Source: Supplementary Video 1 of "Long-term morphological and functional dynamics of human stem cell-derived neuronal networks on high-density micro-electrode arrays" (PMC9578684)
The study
The authors grow neurons from a human induced pluripotent stem cell line (iNGN-EGFP), in which doxycycline switches on neurogenin-1 and neurogenin-2. On day 4 post induction about 30,000 cells are reseeded on the PDL-laminin-coated sensor of a CMOS electrode chip and fed with medium containing rat astrocyte-conditioned medium. They follow the same cultures for about 3 months by microscopy and electrical recording.

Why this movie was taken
It is the basic record of network morphology. It is a single panel with no drug treatment. Green is EGFP fluorescence from the iNGN-EGFP cells (10x objective, upright epifluorescence microscope). Each image is stitched from 40 fields covering the sensor area (stated as 3.85 x 2.10 mm). The printed label gives days post induction (dpi), from 22 to 90; imaging was roughly weekly, so the movie may include repeated or transition frames. Printed scale bar 250 µm, which does not match the stated sensor width well, so absolute sizes are uncertain. Which of the three cultures is shown is not stated.

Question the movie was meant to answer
Does the arrangement of the neurons on the sensor change over weeks in culture, and if so, how and when?

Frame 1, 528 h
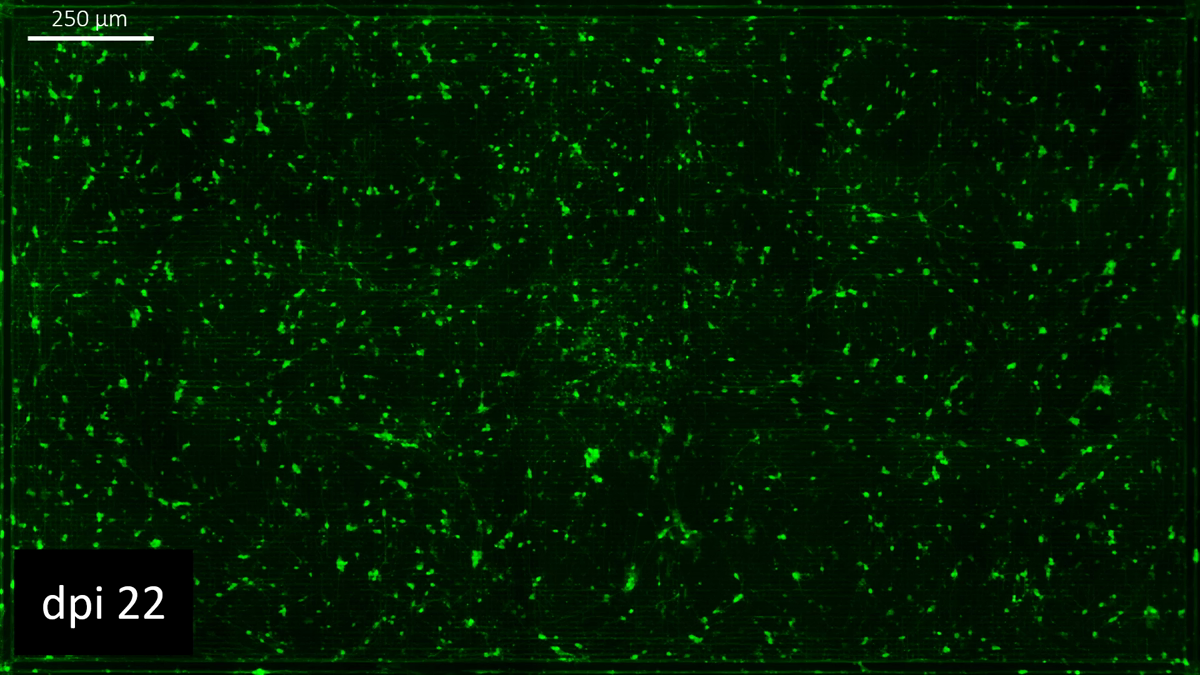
These are human neurons made by forcing stem cells to express neurogenin-1 and -2, proneural transcription factors that push them out of division and into a neuronal fate within days; in other work such cells become mostly excitatory. Because the neurons should be largely postmitotic, later changes in arrangement would come from migration, neurite growth, adhesion and cell loss rather than from new cells. Polylysine and laminin hold somata and growth cones to the chip, while astrocyte-conditioned medium supplies soluble support for survival and synapse formation. Neurites adhere to each other and generate tension, so a network's layout reflects a contest between grip on the substrate and pull between cells. The movie asks whether that balance shifts over weeks.

At dpi 22 substrate attachment appears to be holding: EGFP-filled somata lie scattered across the whole sensor, mostly single or in clumps of a few cells, with no large aggregates and no thick cables joining them. A few somata extend thin, curved processes toward neighbours. The neurite web is probably denser than it looks, since fine axons carry little EGFP at 10x, and the straight parallel striations follow the chip's layout, so they cannot be counted as neurites. EGFP shows position, not synapses or firing.

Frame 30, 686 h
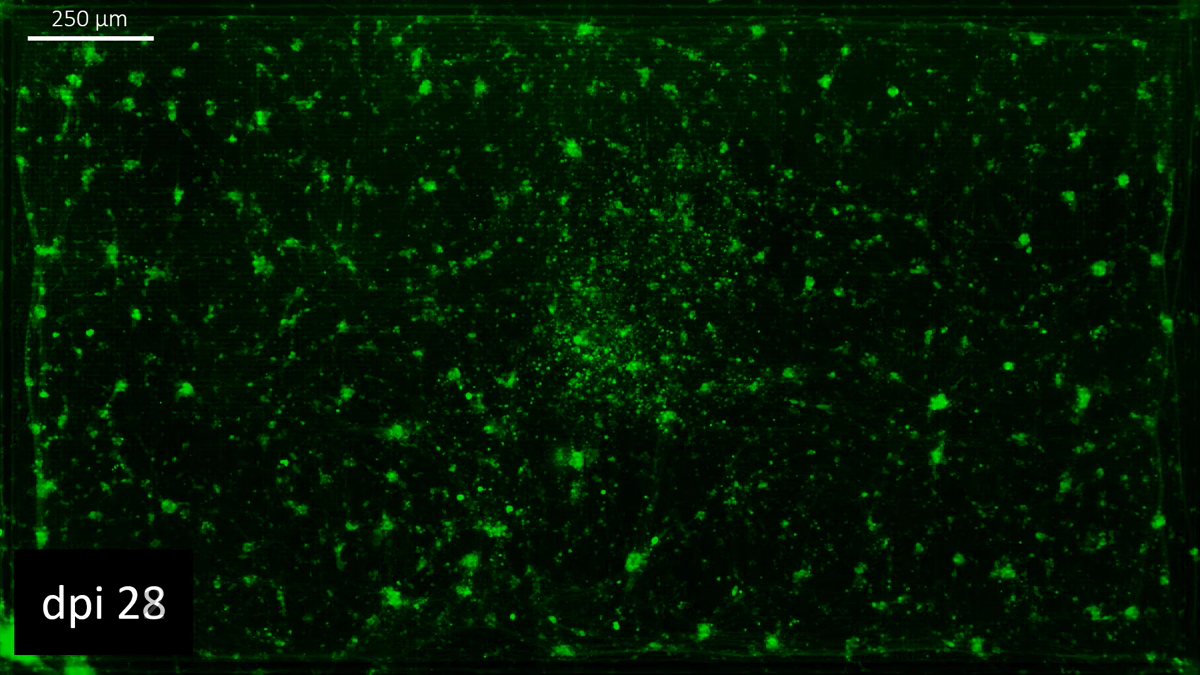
Neuron-neuron adhesion is starting to win over grip on the laminin. By dpi 28 many of the scattered single somata have given way to fewer, rounder multicellular clumps with emptier ground between them. Several clumps sit at or near sites of small dpi 22 groups, which suggests local recruitment: neighbours probably creep in or are reeled in by tensed neurites, as adhesion molecules such as NCAM and N-cadherin hold somata together. Loss of isolated cells could also thin the gaps, and EGFP cannot separate the two. The clumps' soft outlines fit cells piling up out of focus.

Near the sensor's side edges, thin strands now link clumps, probably fasciculated neurites following the border. A dense EGFP mass has also appeared at the lower-left corner, on and beyond the sensor's border, where dpi 22 showed only a few cells. In the centre, the patch of fine EGFP specks has spread and become denser. The specks are about as large as single somata elsewhere, roughly 15 µm, so small rounded cells gathering or becoming visible are as likely as fragments of dying ones.

The movie blends two imaging days, so the pace within this week is unknown.

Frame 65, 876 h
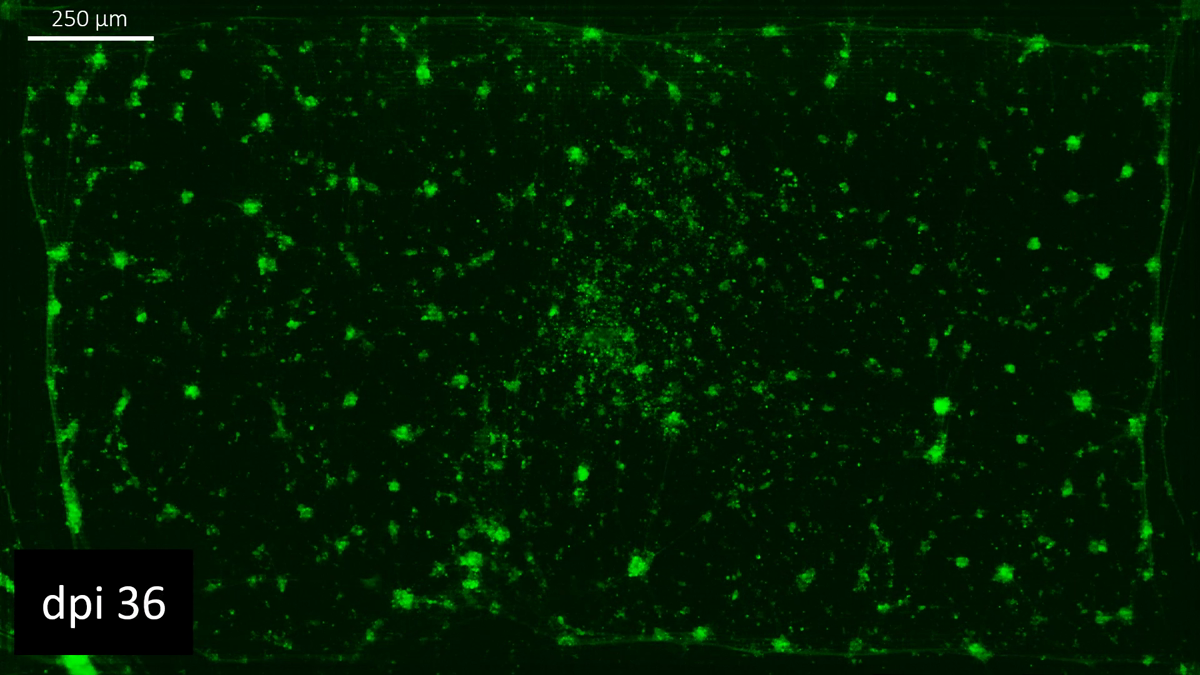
Tension is now reshaping the network from its rim. By dpi 36 the left-hand border strand has thickened and shifted inward, most at its lower end, while interior clumps nearby have barely moved, so a misaligned image is unlikely. The beads of somata once spaced along its lower part have been replaced by a more continuous cable with a long cell mass. Adhesion probably zipped the neurites together, as it does against axon tension in mouse olfactory cultures (PMC5478281), and the bundle then shortened, perhaps through actomyosin, dragging attached somata as their grip on the laminin failed. The right-hand border strand has also thickened and bowed inward, by about 20 to 60 µm.

Inside, most large clumps keep their positions and many look more compact, while the ground between them has emptied further. This fits continued local gathering rather than long-range migration, though death of single cells would look the same. The central specks have thinned too, which favours transient debris or weakly held cells over a growing population. The frame shows dpi 36 alone, so the path of the strand since dpi 28 is unseen.

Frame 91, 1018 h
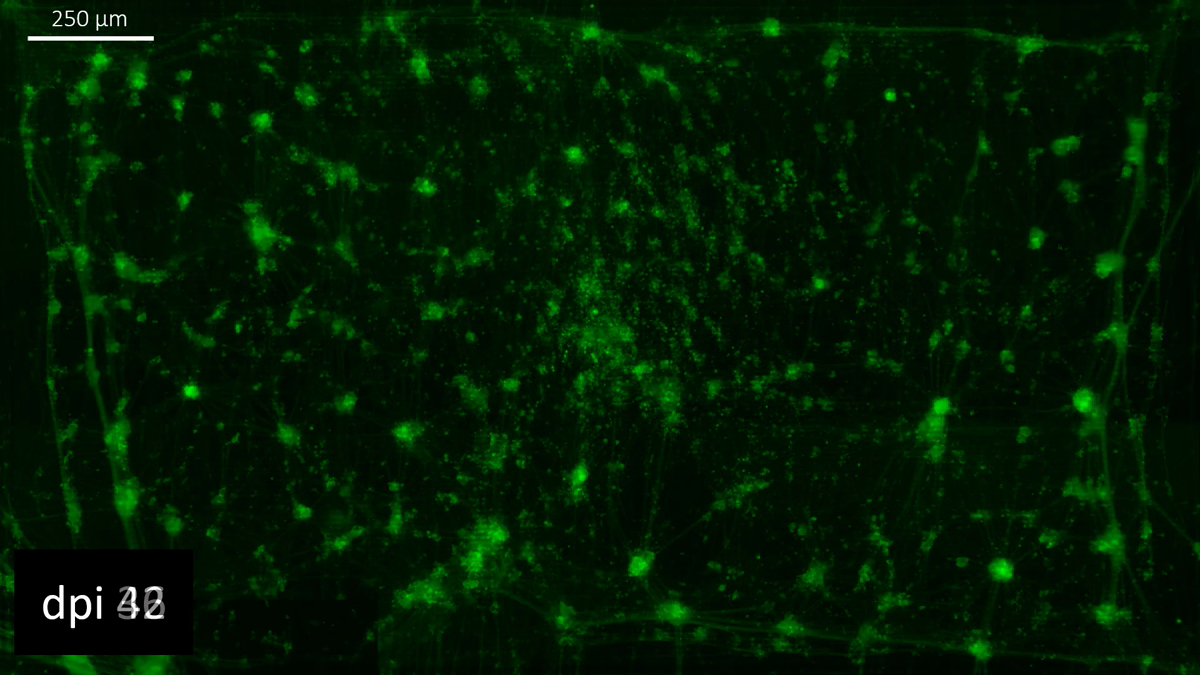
The border cables keep losing the contest with tension and are hauling their clumps inward. This frame blends dpi 36 into dpi 42, so the doubled strands along both side edges are the same cables before and after, not new branches. The left cable and its beaded cell masses have moved toward the interior, the right one has moved in as well, and part of the bottom strand has risen. Isolated interior clumps have barely moved, which argues for real displacement.

Inside, clumps are now fusing: two neighbours in the upper left are being replaced by one larger mass lying between them, and a lower-left group is consolidating. Mutual pulling explains that midpoint better than cell death, which would simply leave gaps. Fine processes radiate from several clumps, plausibly the neurites carrying the tension. The newer masses look soft, as if cells have piled above the focal plane, though poorer focus that day could contribute.

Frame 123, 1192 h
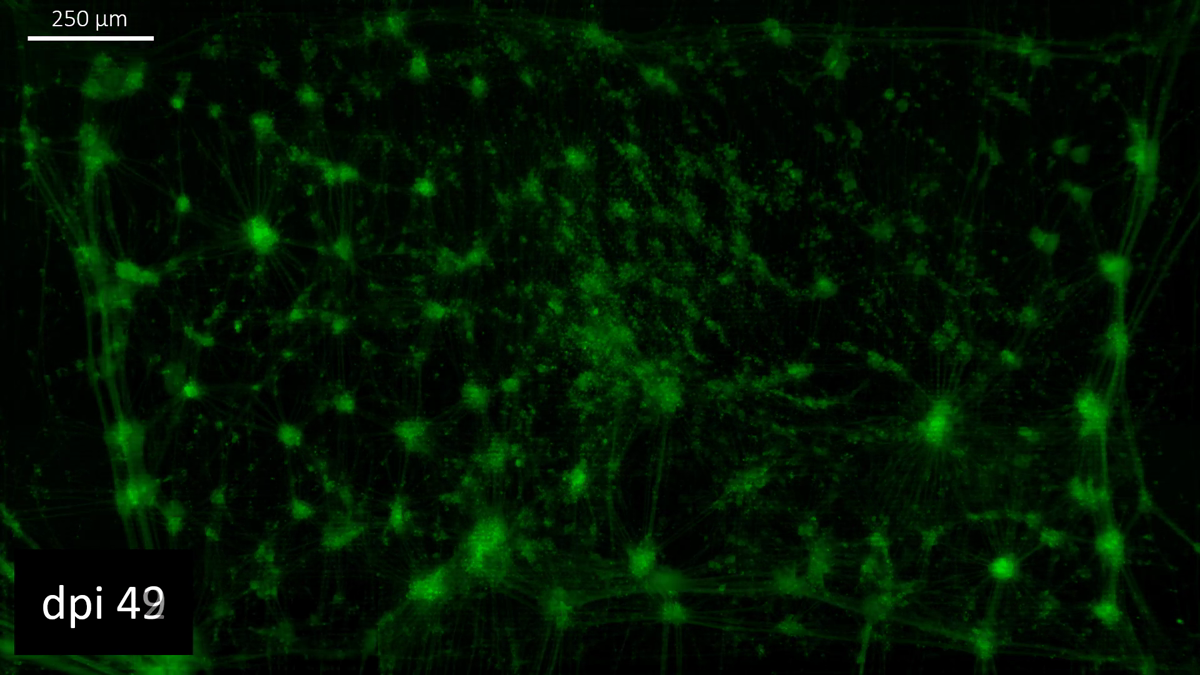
Tension now acts mainly through local fusion and one yielding edge. The bottom cable has bowed inward by up to about 100 µm, carrying a cell mass up against an interior clump; the fainter lower line is its dpi 42 position lingering in the blend. The left cable has crept inward only slightly, by about 35 µm, and looks looser and more multistranded, partly for the same reason, while the right cable has nearly stopped, so pull and anchorage may be approaching balance there. Neighbouring clumps in the upper-left corner, and a pair on the right cable, have merged.

Most interior clumps have stayed put, but several now show a clear star of straight processes, especially the large right-hand one. Neurite bundles tensed on all sides would hold a clump in place, though brighter or thicker bundles may simply be easier to see.

The central specks persist and the densest of them are gathering into two soft mounds, which suits small, weakly labelled somata that adhere to each other better than transient debris. The slanting streaks above them are the same cells seen twice in the blend, not aligned neurons. Softer focus exaggerates the merging.

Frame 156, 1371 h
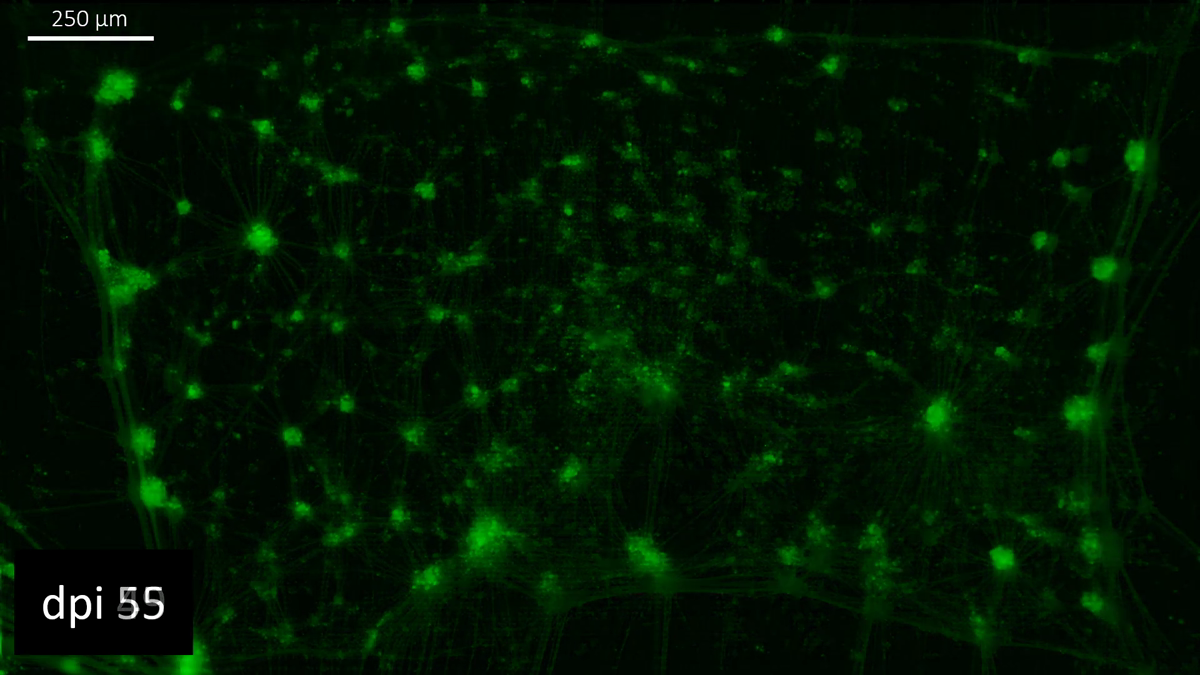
The interior network is now consolidating more than rearranging, while its rim is still yielding. Between dpi 49 and 55 the largest movement is along the bottom cable, whose clumps rose a further 55 to 90 µm or so into a deeper arch. The paired clumps low on the left cable moved inward by about 55 µm and most clumps along the right one by about 25 to 50 µm, while the star-shaped interior clumps stayed in place. My suggestion that the right cable was near balance was therefore premature. Near the bottom cable, a mass on the cable and the clump just above it now appear as one larger body, a likely fusion.

The upper-left corner mass and several others have become smaller, rounder and brighter, as expected if cell-cell adhesion and neurite tension pack somata more tightly. The central specks have thinned even though individual somata are better resolved at clump edges, so blur alone cannot explain it; recruitment, death or detachment could.

The cables and radiating neurites look fainter, but this need not mean retraction: the suspended bundles may lie out of focus, or exposure may differ.

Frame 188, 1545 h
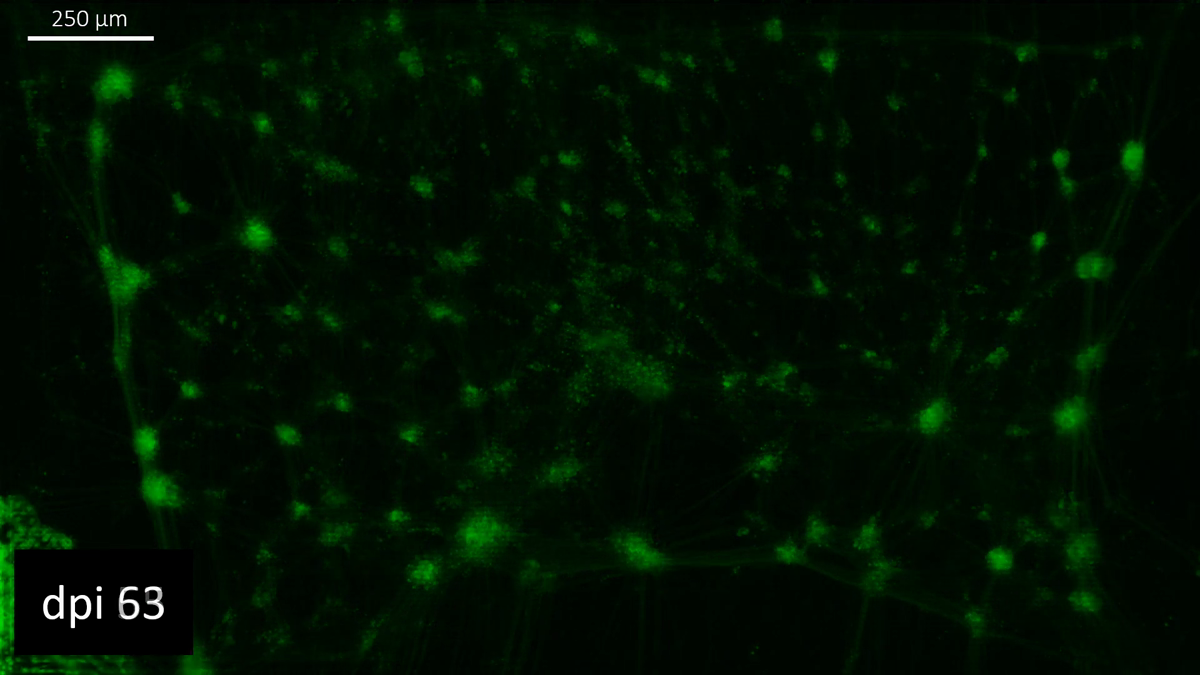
The interior network is now close to mechanical balance, while the edge culture is giving way. Between dpi 55 and 63 most interior clumps kept their places. Clumps along the right cable and the lowest pair on the left one crept slightly inward, and a loose group low on the right cable rounded up into a compact mass. The single, cleaner bottom cable is not new: it was largely in place by dpi 55, and the lower strands seen before belonged to dpi 49.

The main event is a dense, sharp-edged, granular sheet of EGFP cells that has entered the lower-left corner, outside the left cable. It has a likely local source: dense EGFP masses, later joined by thick neurite bundles, have occupied this corner and its border since dpi 28, and the sheet is continuous with a bright band along the border. Cells there may have multiplied or migrated onto the sensor, or a mat from beyond the edge may have peeled off and been pulled inward or folded over. EGFP cannot separate these, and the path of the sheet is unseen.

Softer focus that day dims neurites and smooths clumps, so it cannot show neurite loss.

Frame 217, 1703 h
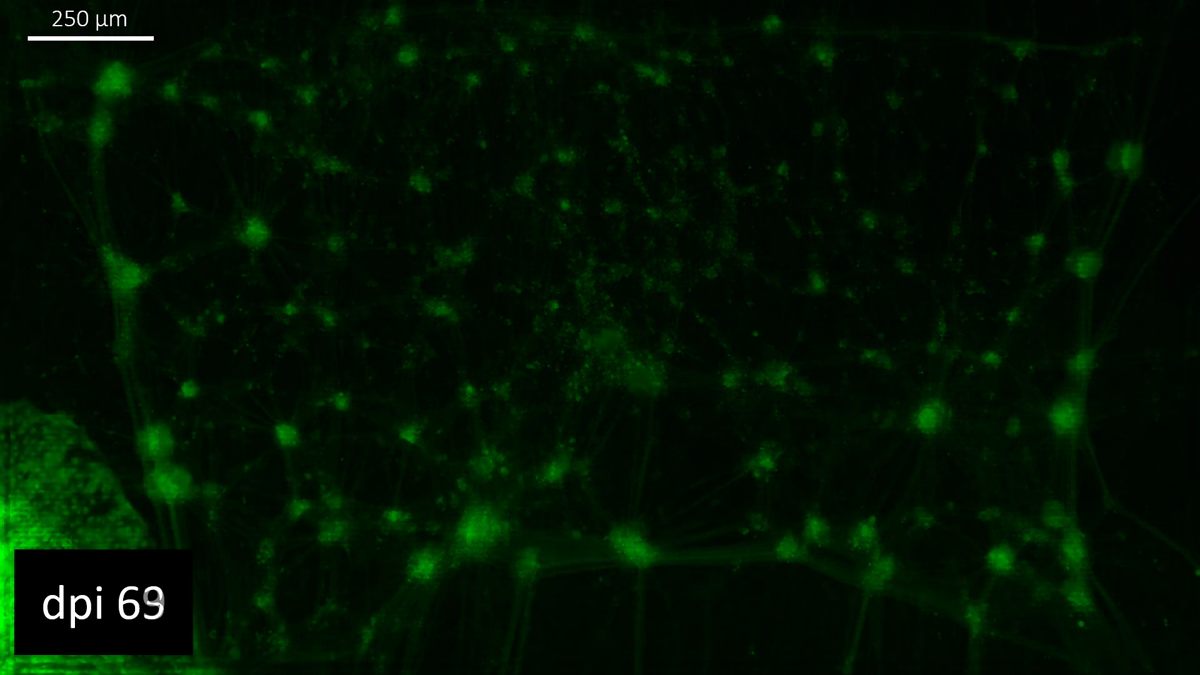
A coherent sheet of EGFP cells is now advancing onto the sensor beside a network whose interior has settled. Between dpi 63 and 69 it expanded from the lower-left corner almost to the left cable, climbing some 300 µm along the sensor's edge, or about 50 µm a day, behind a smooth, convex front of closely packed cells with a few small gaps. A mat reeled in by neurites should show taut edges or attached strands, and none are visible. Outgrowth of dividing cells that escaped induction or lost neuronal commitment therefore looks at least as likely, though only a division marker could prove it. Collective migration or a drifting, detached mat also remains possible, since the path between imaging days is unseen.

The lowest two clumps on the left cable have moved inward by about 45 µm, locally, next to the sheet. It may be pushing them, but a gap remains at their level, so continuing neurite tension could suffice. The right cable crept inward slightly, while interior clumps held their places.

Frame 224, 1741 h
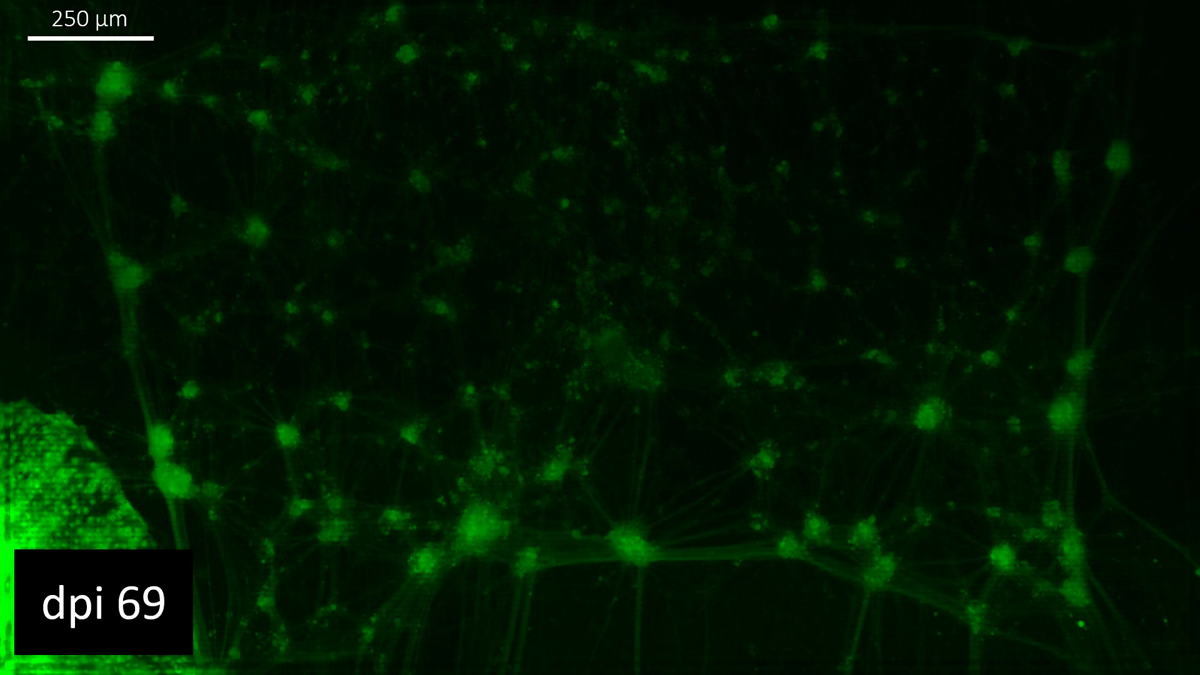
The network itself holds still here: the last trace of dpi 63 fades out and leaves dpi 69 alone, so small differences belong to the week already described. Seen cleanly, the left cable is a narrower, straighter bundle, and its lowest two clumps lie slightly further inward, pressed together and drawn out along it. That shape suggests tension along the neurites. The top clump on the right cable has also moved slightly inward, while interior clumps kept their places.

Straight processes fan out sharply from the bottom cable and large interior clumps, so these bundles survived and their dimness at dpi 63 was largely focus. The central specks are sparser, but the upper field is also dimmer, so loss of cells is uncertain.

The EGFP sheet has the same front and a dark gap still separates it from the cable. Its bright dots are about the size of somata and irregularly spaced, with at most a faint trace of the chip's electrode rows, so they are probably packed cells. Packed cells would fit a growing layer, a migrating one or a folded mat equally well, so the texture does not tell these apart.

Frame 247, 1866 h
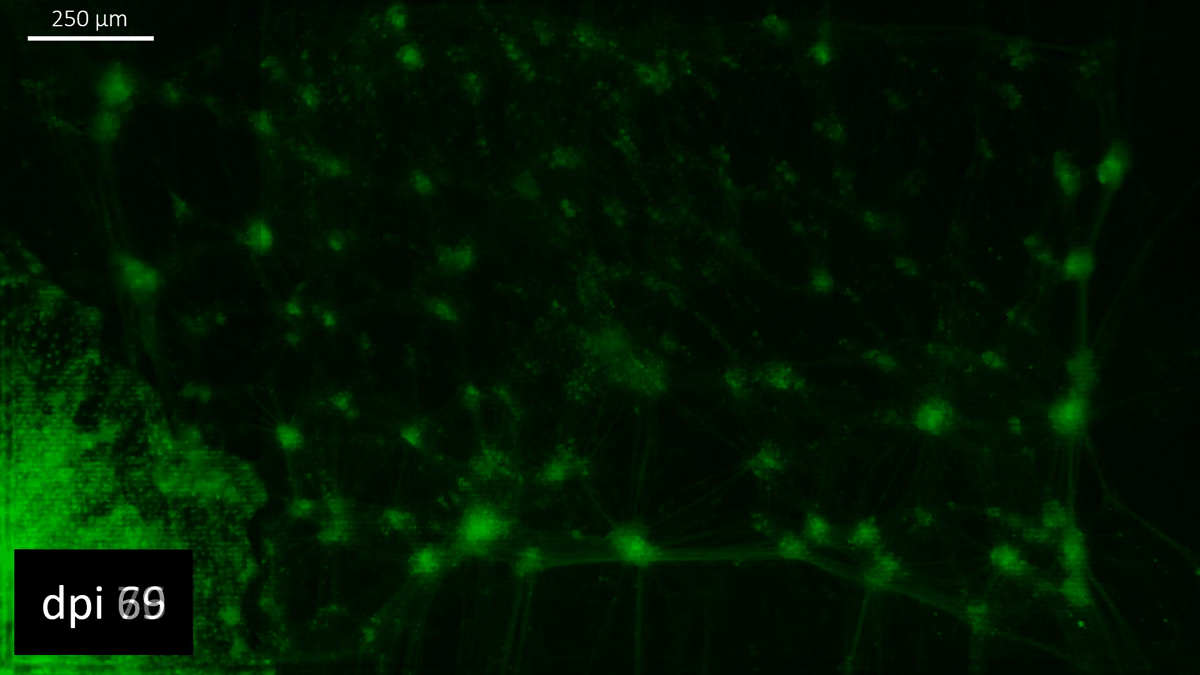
The EGFP sheet has overrun the lower left cable and is spreading into the network, while most of the network beyond its reach stays put. This frame fades dpi 69 into the next imaging day. The sheet has closed the dark gap, climbed about 400 µm along the sensor's left edge and sent a lobe past the cable. The lowest clumps of the cable appear to have been carried inward rather than simply buried: a rounded mass where the cable now meets the sheet's upper edge lies some 75 µm further in than the upper of the pair did. Pushing by the sheet and continued neurite tension would look the same.

The sheet gained area on several sides, and its front is now ragged, with internal gaps. A mat of fixed size drifting in fits this less well than active spreading, so proliferation or collective migration gains ground, although more off-sensor mat could still be arriving. The star-shaped clump just ahead has not moved, so the sheet is not visibly pushing it.

The upper left cable looks doubled only because two days overlap; its middle clump has shifted inward by about 25 µm. On the right cable, the top clump and its neighbour have drawn closer.

